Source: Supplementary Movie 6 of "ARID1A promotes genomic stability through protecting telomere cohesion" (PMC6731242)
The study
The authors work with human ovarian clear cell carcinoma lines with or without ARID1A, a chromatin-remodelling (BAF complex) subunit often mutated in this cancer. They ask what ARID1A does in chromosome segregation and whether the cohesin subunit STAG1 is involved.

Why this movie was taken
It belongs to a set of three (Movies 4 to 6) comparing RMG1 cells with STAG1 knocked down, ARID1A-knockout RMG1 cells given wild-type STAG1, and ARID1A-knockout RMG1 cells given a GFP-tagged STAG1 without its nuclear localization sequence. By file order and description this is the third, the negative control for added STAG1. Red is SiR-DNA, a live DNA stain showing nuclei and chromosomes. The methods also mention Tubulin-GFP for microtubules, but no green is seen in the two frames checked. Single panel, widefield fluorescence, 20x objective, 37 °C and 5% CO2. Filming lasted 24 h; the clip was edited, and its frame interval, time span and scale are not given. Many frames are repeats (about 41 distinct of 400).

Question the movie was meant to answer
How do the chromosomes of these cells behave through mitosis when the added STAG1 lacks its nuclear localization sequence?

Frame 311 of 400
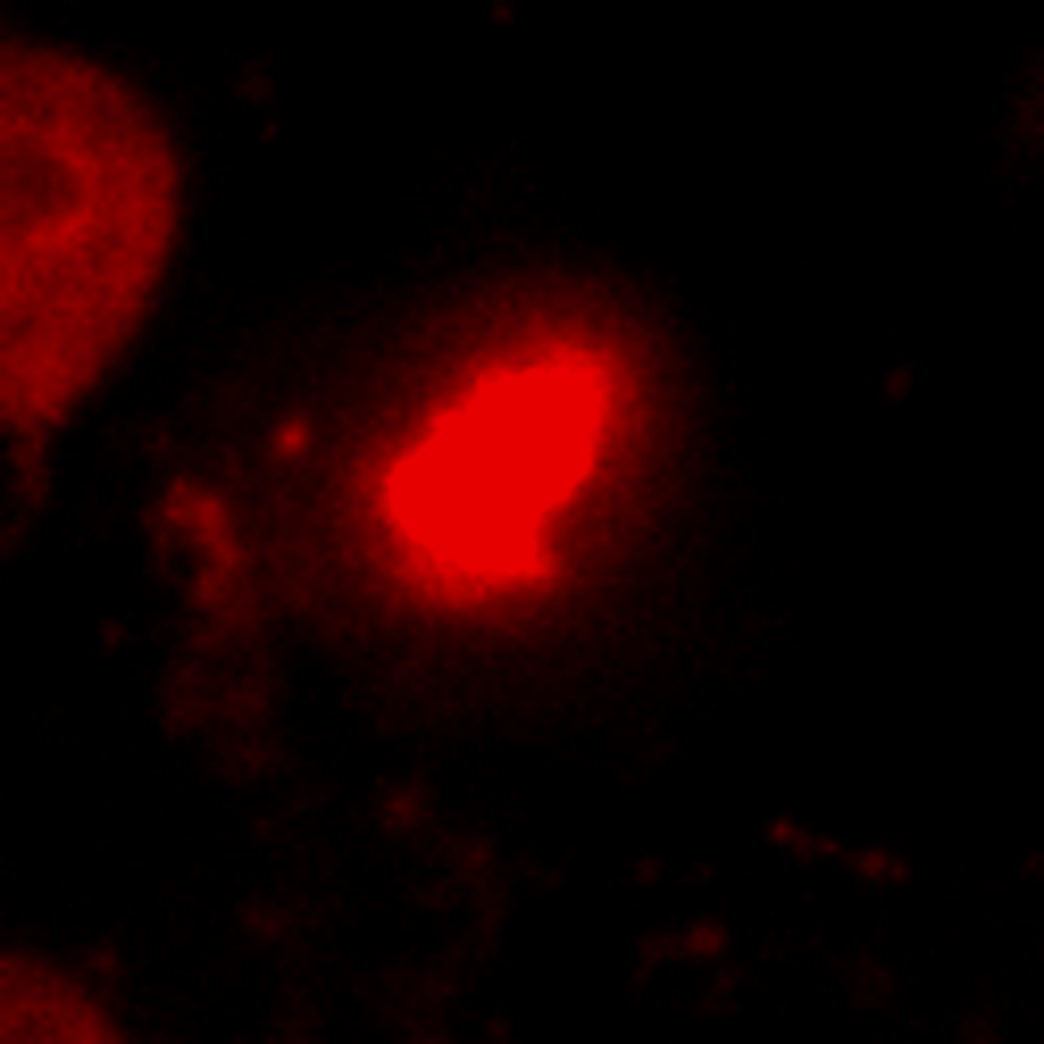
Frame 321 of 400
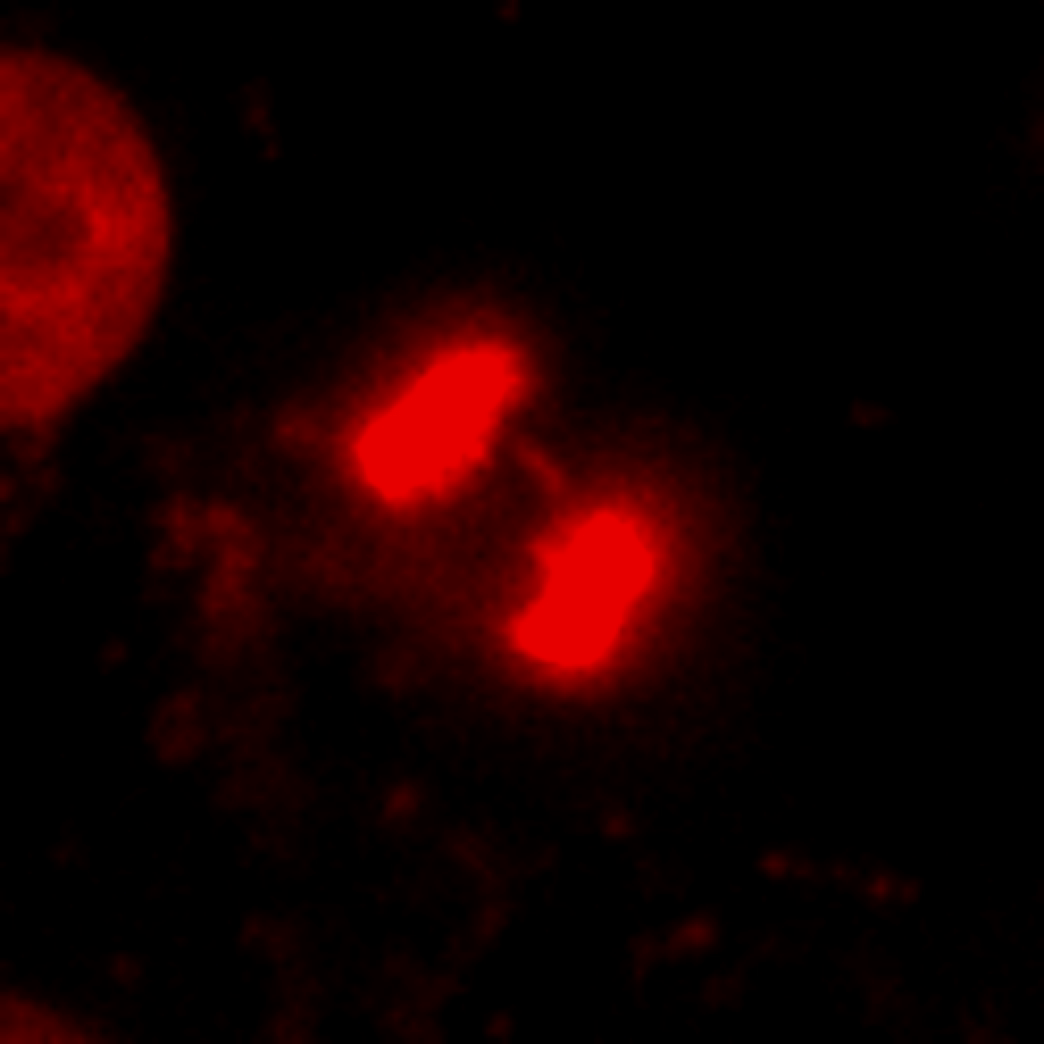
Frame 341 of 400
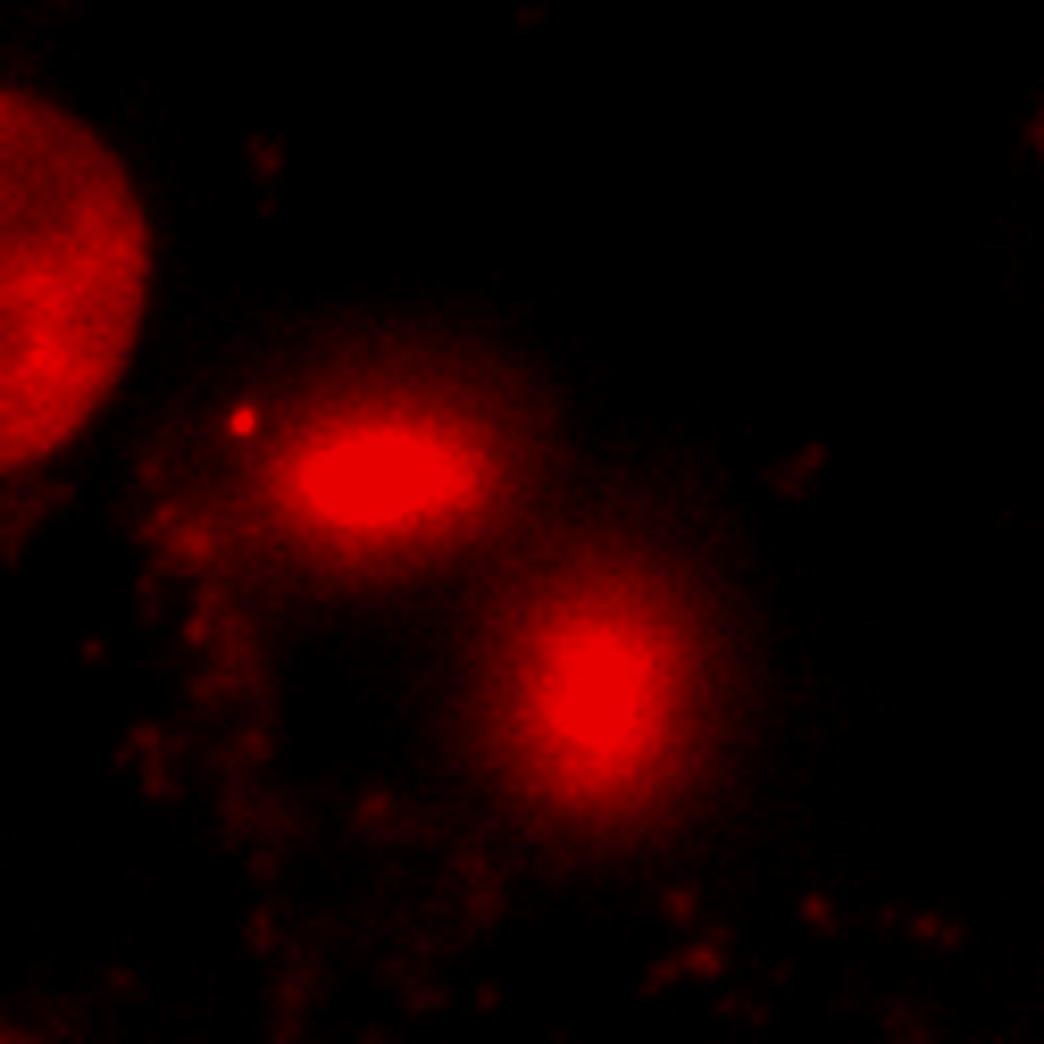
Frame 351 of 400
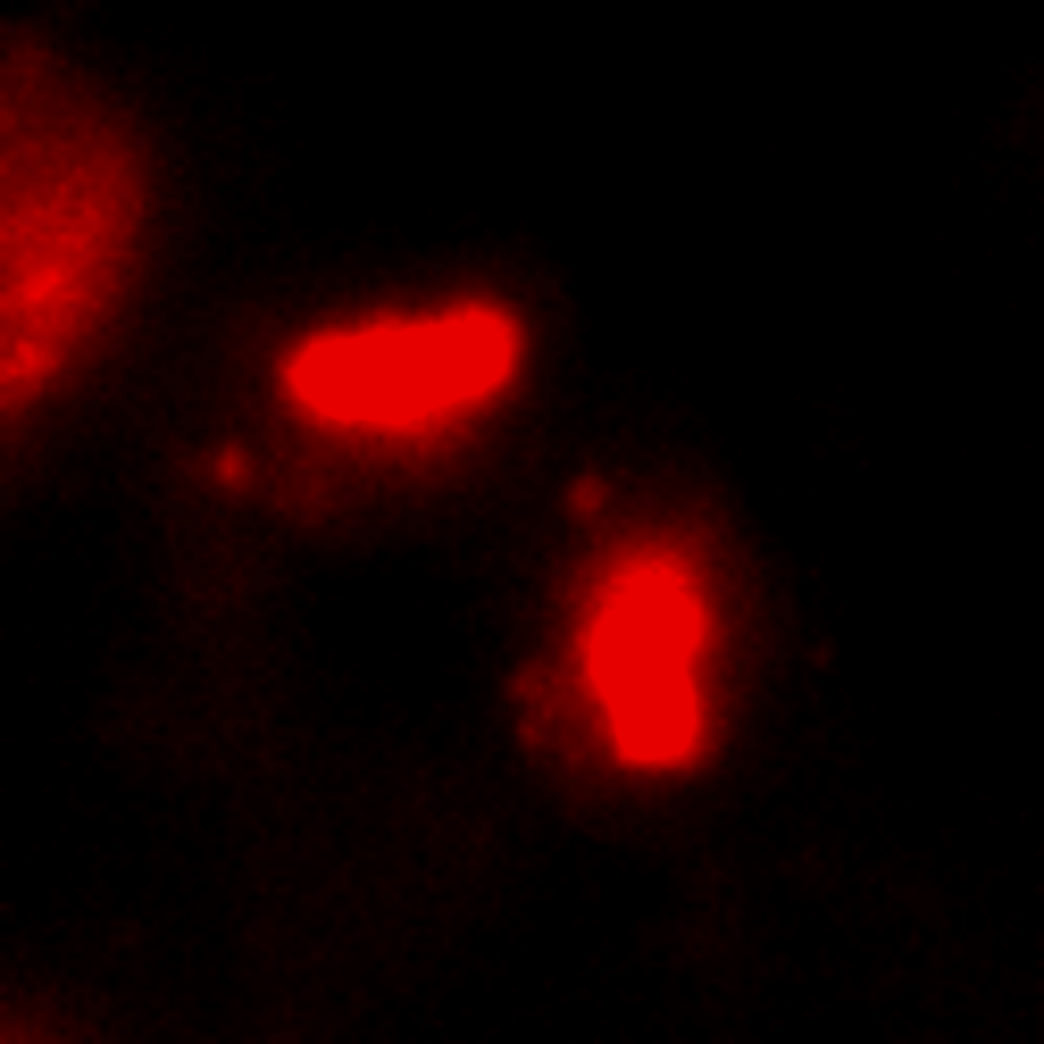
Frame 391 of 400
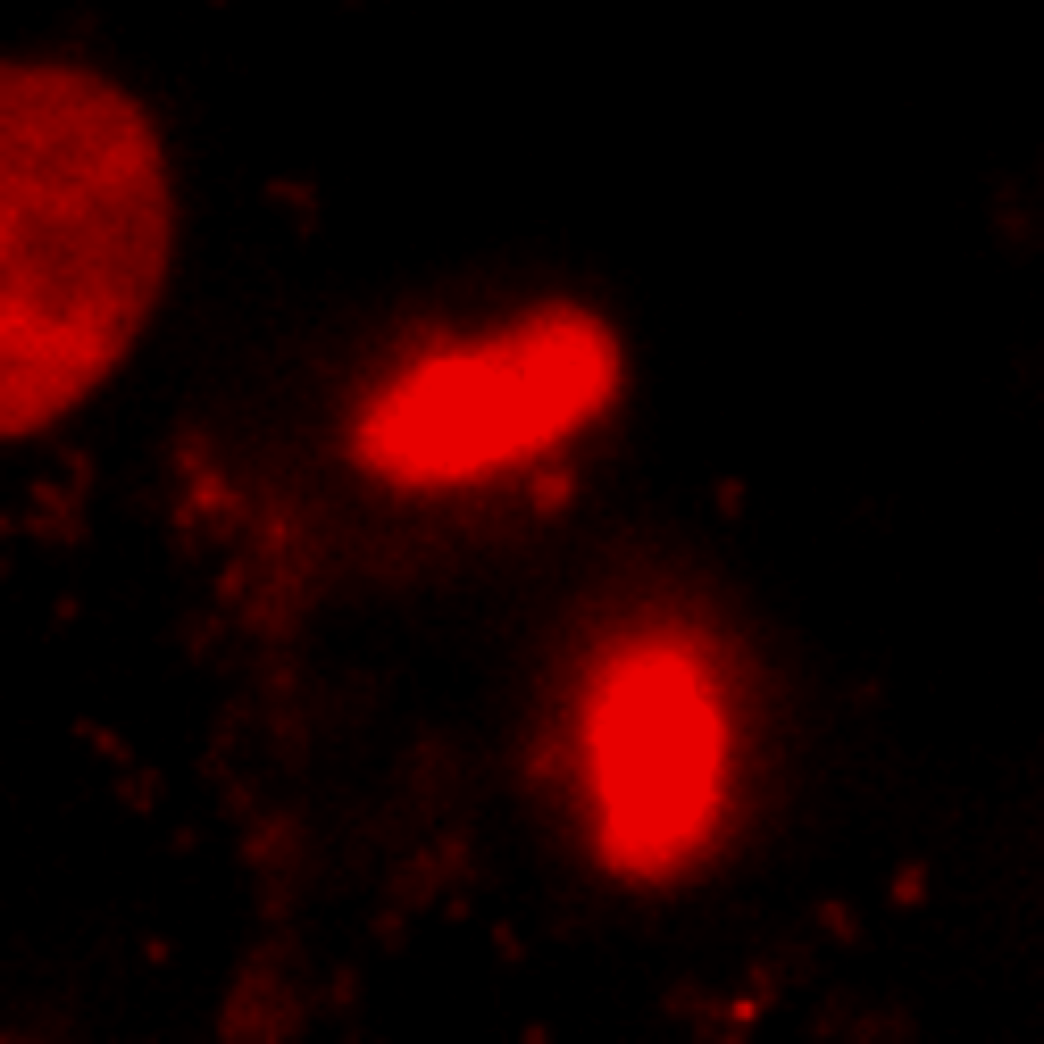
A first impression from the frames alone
The separating sets open like a hinge, and the hinge is on the strand side. The notes record that the sets go from parallel to perpendicular, but not which ends stay close. Judged by eye on the contact sheets, the set ends on the strand side stay at about the same spacing from 321 to 341, while the opposite ends roughly double theirs. The sets turn in opposite senses, so their long axes converge on the strand side through 391. In general, a chromatin linkage at one edge of anaphase can hold that edge back, so an inference is that an ultrafine or out-of-focus tether outlasts the visible strand and works as the pivot. This would revise the reading that the strand fully resolved by 331. Any opposite turning makes a hinge on one side or the other, so the match in side alone has about an even chance of being coincidence. One-sided furrowing or daughter respreading could also cause it.

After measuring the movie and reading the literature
Daughter chromosomes swing open, tether not shown
In one cancer cell the two separated chromosome sets swung open like a hinge on the side where a thin DNA strand had been, but in the only other cell with a clear strand side the hinge was on the opposite side, so a link between strand and hinge is not shown.

What could not be tested comes first. The movie shows DNA only, so no tether, furrow or spindle test of the cause was possible, and only two cells in the set allow hinge side to be compared with strand side. They split: one match (this cell), one mismatch (Movie 3).

The swing itself is real in this one division. Between frames 321 and 341 the strand-side end spacing has no net change (205 to 204 px, passing 237) while the opposite side grows 1.7-fold (244 to 418), and the set axes go from 14 to 88 degrees apart. The sense of opening holds at eight times and three thresholds. Frame 341 is defocused, and its strand-side value ranges from 187 to 235. Afterwards the angle falls slowly to 67 degrees, and the strand-side ends part too, to 311 px by 361, so they are not held through 391.

No tether is seen. A ridge measurement that finds the strand at 321 (contrast 30) finds 4.7 and 4.9 at 331 and 341, at inconsistent positions. Ultrafine bridges would escape it. A dot near the pivot from 351 drifts to the upper daughter and resembles cytoplasmic puncta.

Sibling movies: in TOV21G (Movie 3) the main strand and stub lie on top, yet the top ends open to 143 px against 110 below, axes over 60 degrees apart. That turn comes several images after the strand was last seen across the gap, and a weaker strand lay below, so it is not a clean refutation. The wild-type cell (Movie 1), without a discrete strand, hinges 27-39 degrees, changes side within two images and is near parallel by 55. Against my reading, large turns occur in 2 of 2 cells with a sided strand and 0 of 1 without. Movie 2's bridges are near-central; its hinge is on the right, its strongest bridge slightly left. Movie 5 ends after two anaphase images without hinging; Movie 4 goes black.

The paper shows the 321 view in Fig. 5m and arrows the strand as a lagging chromosome; turning is not mentioned in what I read. The nearest paper opened, PMC4949487, links asymmetric furrowing to spindle tilt of 5-10 degrees; an in-plane hinge of this size is not in it. SiR-DNA can itself cause bridges (abstract).

Judgement: observation confirmed in one cell; tether inference not supported. Ordinary reorientation 70%, early restraint by the strand 12%, lasting tether 8%, undetermined 10%. Scoring hinge side against bridge side in many cells would decide it.

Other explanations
(1) Residual ultrafine or out-of-focus tether as lasting pivot, about 8%. For: same side as the strand; net NE spacing unchanged over two intervals. Against: no clear ridge at 331 or 341 (SiR-DNA cannot show ultrafine bridges and 341 is defocused, so this is weak); NE ends then part by about 100 px; Movie 3 opens on its strand side. (2) The strand briefly restrained the NE side up to 321 and set the sense of turning, cytokinesis then carrying it on, about 12%. For: 14 deg opening in the same sense at 321; large turns only in strand-bearing cells (2 of 2, against 0 of 1). Against: Movie 1 starts with 27-39 deg and no strand; Movie 3 already opens on its strand side at frame 25 (68 against 60 px). (3) One-sided furrow from the SW: a form of the best explanation; a wide dark gap lies on the SW, but haze is mostly optical spread and the cell edge is not visible. (4) Tilt or focus effects: may distort 341, but the turn persists in sharper frames 351-391. (5) The dot near the pivot (351-391) as strand remnant: it is close to the pivot and bright, but drifts from the lower set's tip to the underside of the upper set and resembles the cytoplasmic puncta; undetermined. About 10% left for causes not separable here.

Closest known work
Nearest opened: PMC4949487 (passages, HeLa and MDCK): adhesion makes furrows asymmetric and tilts anaphase spindles in XZ by about 5-10 deg; similar kind of cause, but not in-plane hinging of the two sets and much smaller angles. PMC6959978 (passages, mouse epidermis): division axis reorients mostly within 30 min of anaphase onset; same stage, but it tracks the axis joining daughters, not opposite turning of the two plates, and no bridge. PMC6731242 (source, opened): same cell and strand, no turning. Abstract only: PMC12013513 (unilateral furrowing, C. elegans zygote); PMC10435969 (elastic tethers between telomeres in crane-fly spermatocytes); PMC10509460 (SiR-DNA plus light causes anaphase bridges, so the strand itself may be dye-related). What is left as new: only an in-plane hinge angle and end spacings for single cells; I did not find these measured in print in 7 searches.

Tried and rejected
Ridge search for a residual strand, with 321 as positive control: found at 321, nothing clear at 331-341. From 351 to 371 it finds ridges of 8 to 16, at the position of the dot rather than a line. Haze map for furrow side: not decisive. A first wild-type measurement cut off the lower set and gave false large angles; redone with a local window. Movie 2: right-hand ends become closer (43-47 against 63-76 px, frames 45-50) while its strongest bridge sits at -0.08 to -0.19, slightly to the left, with weaker strands on both sides; some frames are defocused, so not scored. Movie 5: a faint strand-like feature at 391 by eye, sets within 3-4 deg at both images, 198 against 206 px at 401; too short to score. Movie 4: no anaphase, black from frame 12. A fixed-pivot test is not possible: NE spacing follows from distance, length and angle alone.

